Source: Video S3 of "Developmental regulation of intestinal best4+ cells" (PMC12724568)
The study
The authors use zebrafish larvae to study how best4+ cells, a recently described intestinal epithelial cell type, develop. Whether they come from absorptive or secretory progenitors was debated.

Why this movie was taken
It is part of the live lineage tracing. Living, anaesthetised larvae carry two reporters: an atoh1b knock-in making mGreenLantern (mGL), a long-lived fluorescent protein marking secretory progenitors, and the transgene best4:mApple, marking best4+ cells. No other treatment is described. The same gut region is shown twice in greyscale: left, atoh1b:mGL; right, best4:mApple. The confocal clock runs from 00:00 to 32:30, read as hours:minutes; 66 frames imply about 30 min per frame, although the methods give 15 min between images. The exact starting age, gut region and scale are not stated for this file.

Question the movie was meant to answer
How do the mGL and mApple signals in individual intestinal cells relate to each other over time?

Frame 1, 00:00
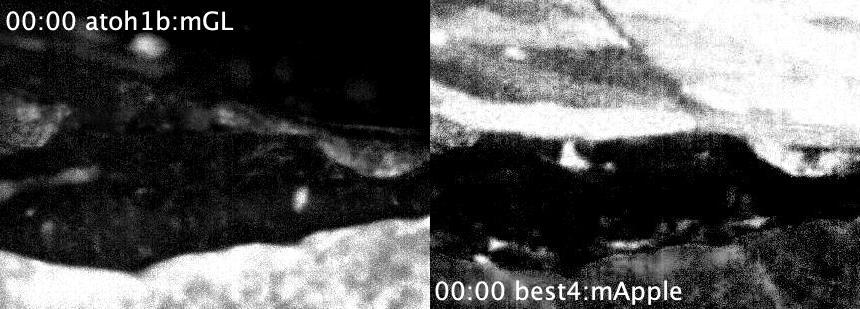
The larval zebrafish intestine is a tube of polarised epithelium in which absorptive enterocytes take up nutrients and scattered secretory cells release mucus or hormones. Best4+ cells are a sparse third population, and in other species their gene expression suggests roles in ion and pH handling. In the gut, Notch signalling typically sorts progenitors: cells that escape it can express Atoh1-family factors and become secretory, while cells with active Notch tend toward absorptive fates. Because mGL is long-lived, it should persist after atoh1b itself is switched off. A best4+ cell descended from a secretory progenitor should therefore carry mGL before or while it gains mApple.

At the start, few cells in the gut, the dark band above what is probably autofluorescent yolk, carry strong reporter. One compact, elongated cell stands out with mGL, a candidate secretory-lineage cell, and it has no clear mApple, so best4 is not detectably on there. An irregular mApple-bright body lies at the opposite, upper gut margin without obvious matching mGL. Its pointed, spread shape is not that of a typical columnar enterocyte, so it may be a non-epithelial or autofluorescent cell. The strong signal outside the gut probably includes background and says little about lineage. No convincing double-positive cell is visible yet.

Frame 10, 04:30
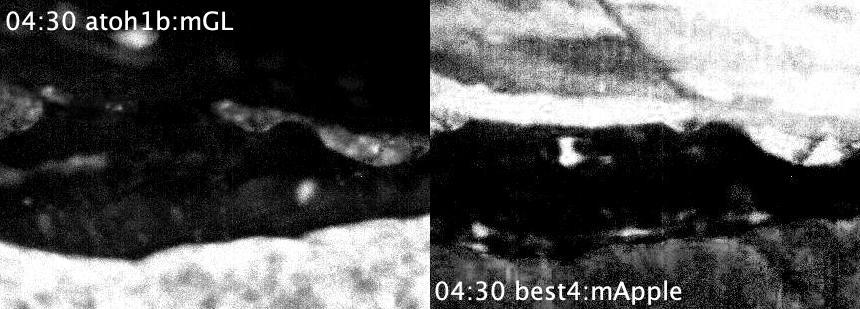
The brightest atoh1b-lineage cell does not clearly switch on best4 over these four and a half hours. It keeps its place and a strong signal, widening at 01:30 and again at 02:30 and each time returning to a single rod. That fits a stable reporter, so it cannot tell us whether atoh1b is still being transcribed. Faint, speckled mApple close to it was already there at the start and varies between frames without a steady rise, so it is not yet evidence of best4 expression. A much dimmer cell nearer the yolk, about midway along the imaged gut, may already carry both reporters: very weak mGL and similarly weak mApple coincide there in most frames, so no order can be read from it.

The mApple-bright body at the upper gut margin changes from a spread wedge to a taller, narrower, waisted form, and still has no obvious mGL. It stays anchored, reshaping rather than crawling, which makes an epithelial cell, possibly best4+, more plausible than my first note suggested. Neighbour crowding or gut movement could equally have reshaped it. If it is a best4+ cell, its mGL may be absent, have been diluted, or be below detection here.

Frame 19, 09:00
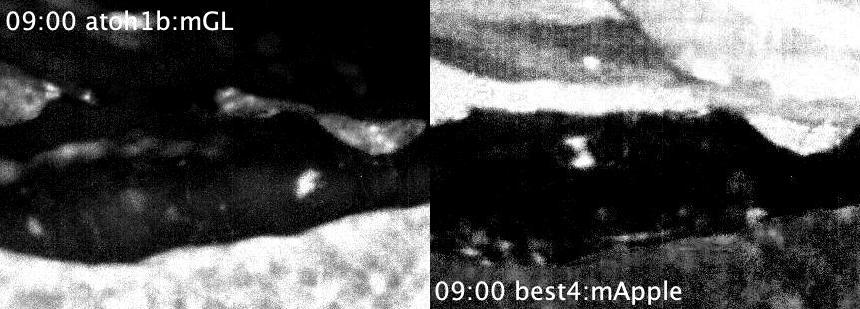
Further atoh1b-lineage cells become visible over this interval. A cell deeper in the gut, barely above background at 04:30, is distinct by 08:00, and a cell near the yolk, far along the gut from the brightest one, gains mGL by 08:00–09:00. The deeper cell has no mApple; at the far near-yolk cell, bright mApple streaks along the gut edge hide any weak signal. A dimmer cell also near the yolk, midway between that one and the brightest, keeps weak mGL and weak mApple at the same spot, so it is a candidate for a cell already expressing best4. All may be gaining reporter or moving into focus.

The brightest mGL-positive cell stays anchored, spreading briefly around 06:00 before becoming compact again, and ends slightly larger. The faint mApple near it largely overlaps it and shifts with it as the gut moves, but does not rise steadily, so bleed-through or an overlapping neighbour remains possible.

The mApple-bright cell keeps its place while its outer end flares and then contracts, leaving two lobes joined by a thin neck. Cytokinesis usually finishes faster, and the lobes have not separated, so reshaping between neighbours or a tilt through the optical plane is likelier than division. A faint mGL-channel streak now reaches its level, but it runs along the gut like luminal content and does not outline the cell.

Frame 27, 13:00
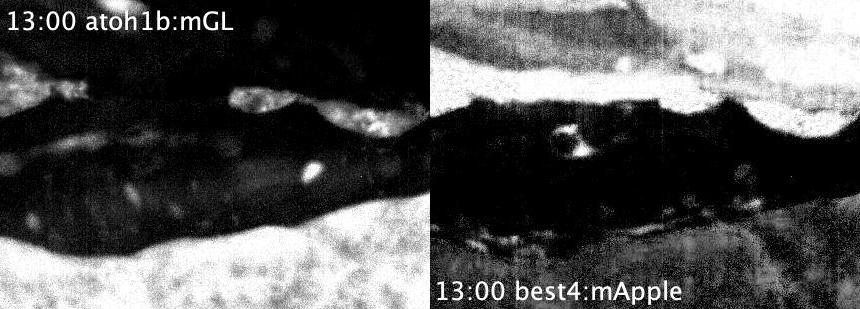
The mGL-bright cell now looks like a genuine double-reporter cell, because its mApple has strengthened. The patch follows the cell through every small shift, and from about 09:30 to 11:00 it brightens to roughly twice its earlier level, then holds there with some flicker. mGL rises far less over the same hours, so bleed-through alone would not give this change. Weak best4 activity fits, though better focus could contribute. The cell broadens around 10:00–10:30, then narrows again without dividing.

The mApple-bright cell appears squeezed between rounded, unlabelled structures. From 09:30 its signal curves around a dark, round profile, a fainter outline comes and goes on its other side, and by 13:00 its outer end forms an arc. Probably it is moulded by neighbouring cells, although internal vacuoles are possible. The lobes never separate, further weakening division.

Deeper in the gut, the weakly mGL-positive cell becomes brighter and more elongated without matching mApple. The dim cell midway along the near-yolk side differs: its mApple coincides with its mGL in almost every frame and both strengthen a little. Two cells of similar low mGL therefore already differ in best4 reporter.

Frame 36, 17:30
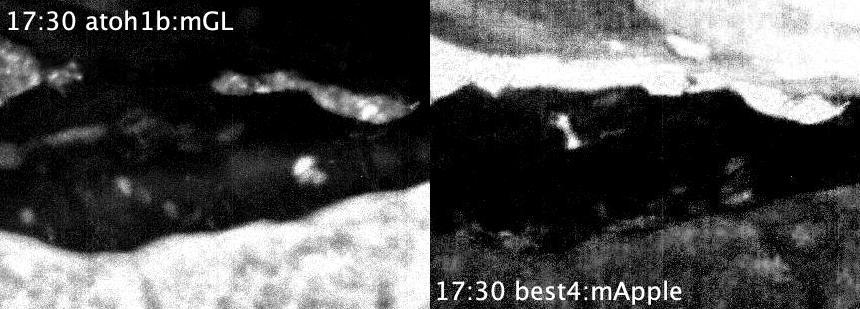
The brightest atoh1b-lineage cell repeatedly changes outline without dividing. At 13:30 a second, dimmer mGL body appears beside it on the yolk side and is gone by 14:00. It is a compact rod through most of the interval, then within one frame becomes broader and lobed at 17:30. This could be rounding before division, reshaping or early breakdown, but the spreading at 06:00, 10:00–10:30 and 13:30 all reversed. Its mApple flickers around the level reached by 11:00, is slightly stronger by 16:30–17:00, and becomes diffuse as the cell broadens. That fits signal from the same cell, with best4 activity still low.

The deeper mGL-positive cell keeps brightening with no mApple, while the dim double-reporter cell near the yolk keeps both signals at one spot. That contrast argues against bleed-through, because the cell with more mGL has no mApple.

The mApple-bright cell loses sight of its neck at 13:30 but is linked again by 14:30, then narrows into a waisted column as its outer arc withdraws by 15:00. A faint side arm returns briefly and is lost by 17:30. Such reversible remodelling at a fixed position fits a cell moulded by its neighbours.

From about 14:30, a weak, irregular mGL patch becomes clearer at this cell's level and partly overlaps it. It may be low lineage reporter, though the patch extends beyond the cell and may belong to overlapping tissue.

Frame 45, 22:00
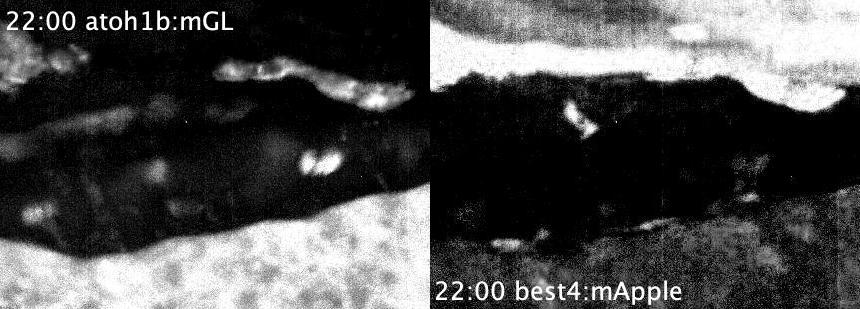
The brightest atoh1b-lineage cell now raises its best4 reporter. It recovers its compact shape by 18:00, so the broadening at 17:30 was not breakdown, and from 18:00 its mApple is a compact spot matching the cell, nearly twice the level of 13:00–17:30, while mGL changes little. mGL was there first, so the order fits a secretory-lineage cell strengthening best4 expression. mApple looks weak and diffuse at 20:30 and 22:00, when the cell broadens or appears as two adjacent bodies, and is compact again at 21:00–21:30. The second body at 22:00 could suggest division, but the earlier reversals make that doubtful. The far mGL-positive cell near the yolk also looks doubled at 22:00, so gut motility during image acquisition probably explains much of this.

That far near-yolk cell gains mGL from about 19:30 and nearly doubles by 21:30, and a matching mApple spot becomes distinct from 20:30. Its mGL was visible for many hours before, so it is a second case of mGL leading clear mApple, although better focus could lift both. The dimmer cell midway along the near-yolk side already carried both reporters and keeps them. The deeper cell stays mGL-only.

The mApple-bright cell tilts and its waist nearly fades at 19:30 and 21:00, yet its lobes are close and linked again at 22:00, which argues against completed cytokinesis.

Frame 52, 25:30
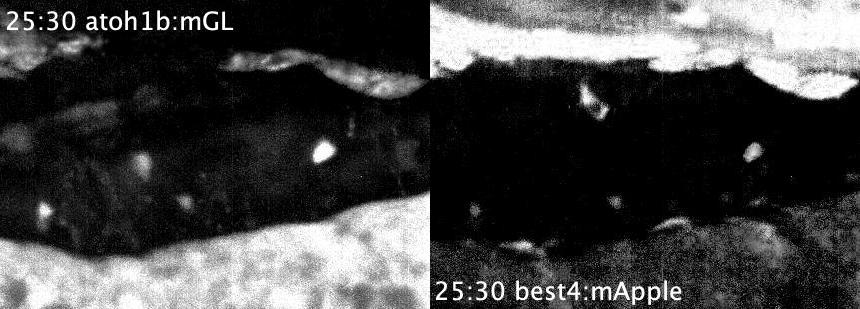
Atoh1b-lineage cells now give the movie's best evidence so far for best4 activation. The brightest mGL-positive cell, whose mApple had already strengthened by 18:00, brightens further in that reporter from 23:00 to 25:30 and matches it closely in shape. Its mGL was present from the start, so the order fits a secretory-lineage cell building up best4 expression. Better focus could contribute, but mApple background elsewhere does not rise with it.

Both dimmer mGL-positive cells near the yolk carry matching mApple in nearly every frame. In the far one, mApple keeps climbing alongside mGL. In the one midway along the gut, both have been weakly present since early in the movie, so no order can be given. A third mGL-positive cell, deeper in the epithelium and with mGL as bright as the dimmer of these two, shows none. That weakens the bleed-through explanation and suggests that only some atoh1b-lineage cells express best4.

The brightest cell is single again by 22:30, so the two bodies at 22:00 were not daughters; gut movement is the likelier cause. The original mApple-bright cell straightens at 24:30, then becomes lobed again without separating, and still lacks clearly matching mGL.

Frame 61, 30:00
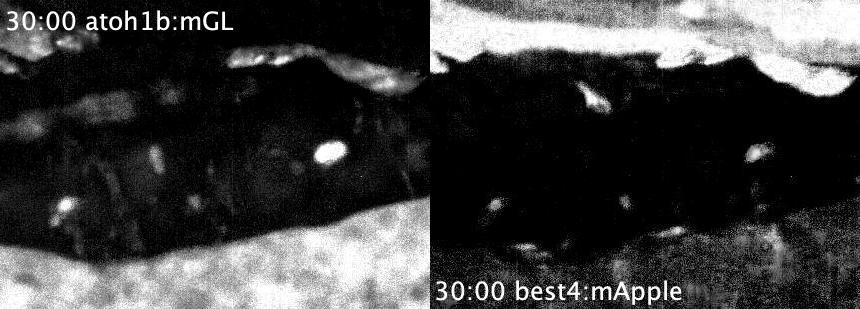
Best4 activity now looks sustained in a subset of atoh1b-lineage cells, and it grows most in the cell near the yolk farthest from the brightest one. That cell's mApple rises to nearly twice its 25:30 level by 29:30–30:00, while its mGL rises only slightly. Best4 reporter is therefore accumulating in a cell whose lineage mark was already high, which simple refocusing would not produce.

The brightest mGL-positive cell keeps matching mApple throughout, rising only slightly and perhaps nearing a plateau. It spreads into several lobes in both channels at 26:30, keeps a small bulge at 27:00 and is single by 28:00, giving no evidence of division. The other near-yolk cell holds both reporters at a steadier, lower level. In both near-yolk cells the two reporters shift together as the gut moves, which supports one cell carrying both. The deeper mGL-positive cell still lacks clear mApple, consistent with another secretory fate or a later start.

The original mApple-bright cell slims into a tapered column, undivided and without clearly matching mGL. Its ancestry remains unresolved.

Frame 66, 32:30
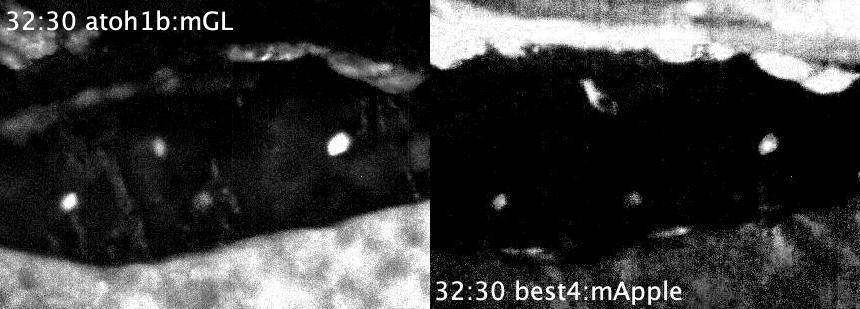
The movie ends with three atoh1b-lineage cells carrying both reporters: the brightest cell and the two near the yolk each keep matching mApple through 32:30. mApple in the brightest cell and in the far near-yolk cell is at its strongest of the movie, so best4 reporter has not clearly stopped accumulating. The deeper cell shows at most a trace of mApple, only a few per cent of its displayed mGL, although its mGL exceeds that of the dimmest double-positive cell, whose displayed mApple equals its mGL. Bleed-through cannot easily explain that pattern. In the brightest and far near-yolk cells mGL preceded strong mApple, supporting a secretory-progenitor origin for at least some best4+ cells. The deeper cell may have taken another secretory fate or simply be later.

None of these cells has divided. At 31:30 all three look doubled along the gut, in both channels, and all are single again by 32:30. The deeper cell stays single at that moment, so the displacement was not uniform. Such brief synchrony points to gut motility displacing the tissue during image acquisition, strengthening that reading of the earlier doublings.

The original mApple-bright cell stays tapered, its inner end again curving around a dark, round profile, probably a neighbour or a vacuole. A weak mGL patch partly overlaps its outer end without tracing the cell, so its origin remains unresolved.

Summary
The larval gut builds its epithelium from absorptive and secretory lineages. Because mGL is long-lived, it should keep marking atoh1b-lineage cells after atoh1b itself switches off. At 00:00 one compact cell carried strong mGL and only faint, speckled mApple. Its mApple then grew gradually: it roughly doubled around 09:30–11:00, nearly doubled again at 18:00, and rose further from 23:00, reaching about five times its early level by 30:30–32:30. Its mGL rose much less.

Dimmer atoh1b-lineage cells became distinct from about 08:00, by gaining reporter or entering focus. The far one near the yolk gained mGL first, then clear mApple from 20:30. The other, midway along the near-yolk side, carried both reporters weakly from early on, and both strengthened. A third, deeper cell stayed essentially mGL-only. This fits best4 switching on in a subset of the atoh1b lineage.

Another cell at the opposite gut margin was mApple-bright from the start and reshaped repeatedly without dividing. It never showed clearly matching mGL. Brief doublings of labelled cells reversed, most tellingly at 31:30, when all three double-positive cells doubled together. They are best explained by gut motility during acquisition.

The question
The movie answers partly. Three cells end with both reporters (25:30 and 32:30). In the brightest, strong mGL preceded strong mApple (compare 00:00, 13:00, 18:30 and 25:30), and in the far near-yolk cell mGL was distinct by 08:00, hours before clear mApple at 20:30. Both support a secretory-progenitor origin for at least some best4+ cells. In the midway near-yolk cell no order can be read, because weak mGL and weak mApple were present together early. Bleed-through cannot easily explain the pattern, since the deeper cell ends with more mGL than the dimmest double-positive cell but at most a trace of mApple.

The relationship is not universal: one cell stays essentially mGL-only, and the original mApple-bright cell lacks clear mGL. Few cells, changing focus, saturated mGL in the brightest cell and possible differences in reporter maturation prevent precise timing or a general rule.

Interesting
1. Best4 reporter built up over a day or more in the brightest cell, and no labelled cell visibly divided. Best4 fate may mature slowly in a post-mitotic cell rather than switch on abruptly. Confidence is moderate for the gradual rise and the lack of division, and low for the timing of transcription, because reporter brightness lags and accumulates. EdU pulses and staged best4 in situ hybridisation would test this.

2. The original mApple-bright cell may have lost or diluted its mGL, or never had enough to detect. It could also be a non-epithelial or autofluorescent cell. A non-secretory origin is less likely in light of separate zebrafish work, where all best4 cells carried a pan-secretory marker and were absent from ascl1a mutants, which lack secretory cells; best4 cells were also lost in notch2 mutants (PMC12724590). A second, later use of Notch could thus turn some secretory-lineage cells into best4+ cells. Confidence is low for this particular cell. Permanent Cre labelling from atoh1b, with an epithelial marker and best4 in situ, would test it.

3. The dark gut band becomes about 1.7 times deeper between 00:00 and 32:30. The labelled cells near the yolk and the brightest cell end farther from the yolk, and the mApple-bright cell ends farther from the upper margin. The gut may be growing or its lumen widening while the cells are carried with it. Confidence is low to moderate, since larval drift or a tilted plane could contribute. Volumetric imaging with membrane and lumen labels would test it.

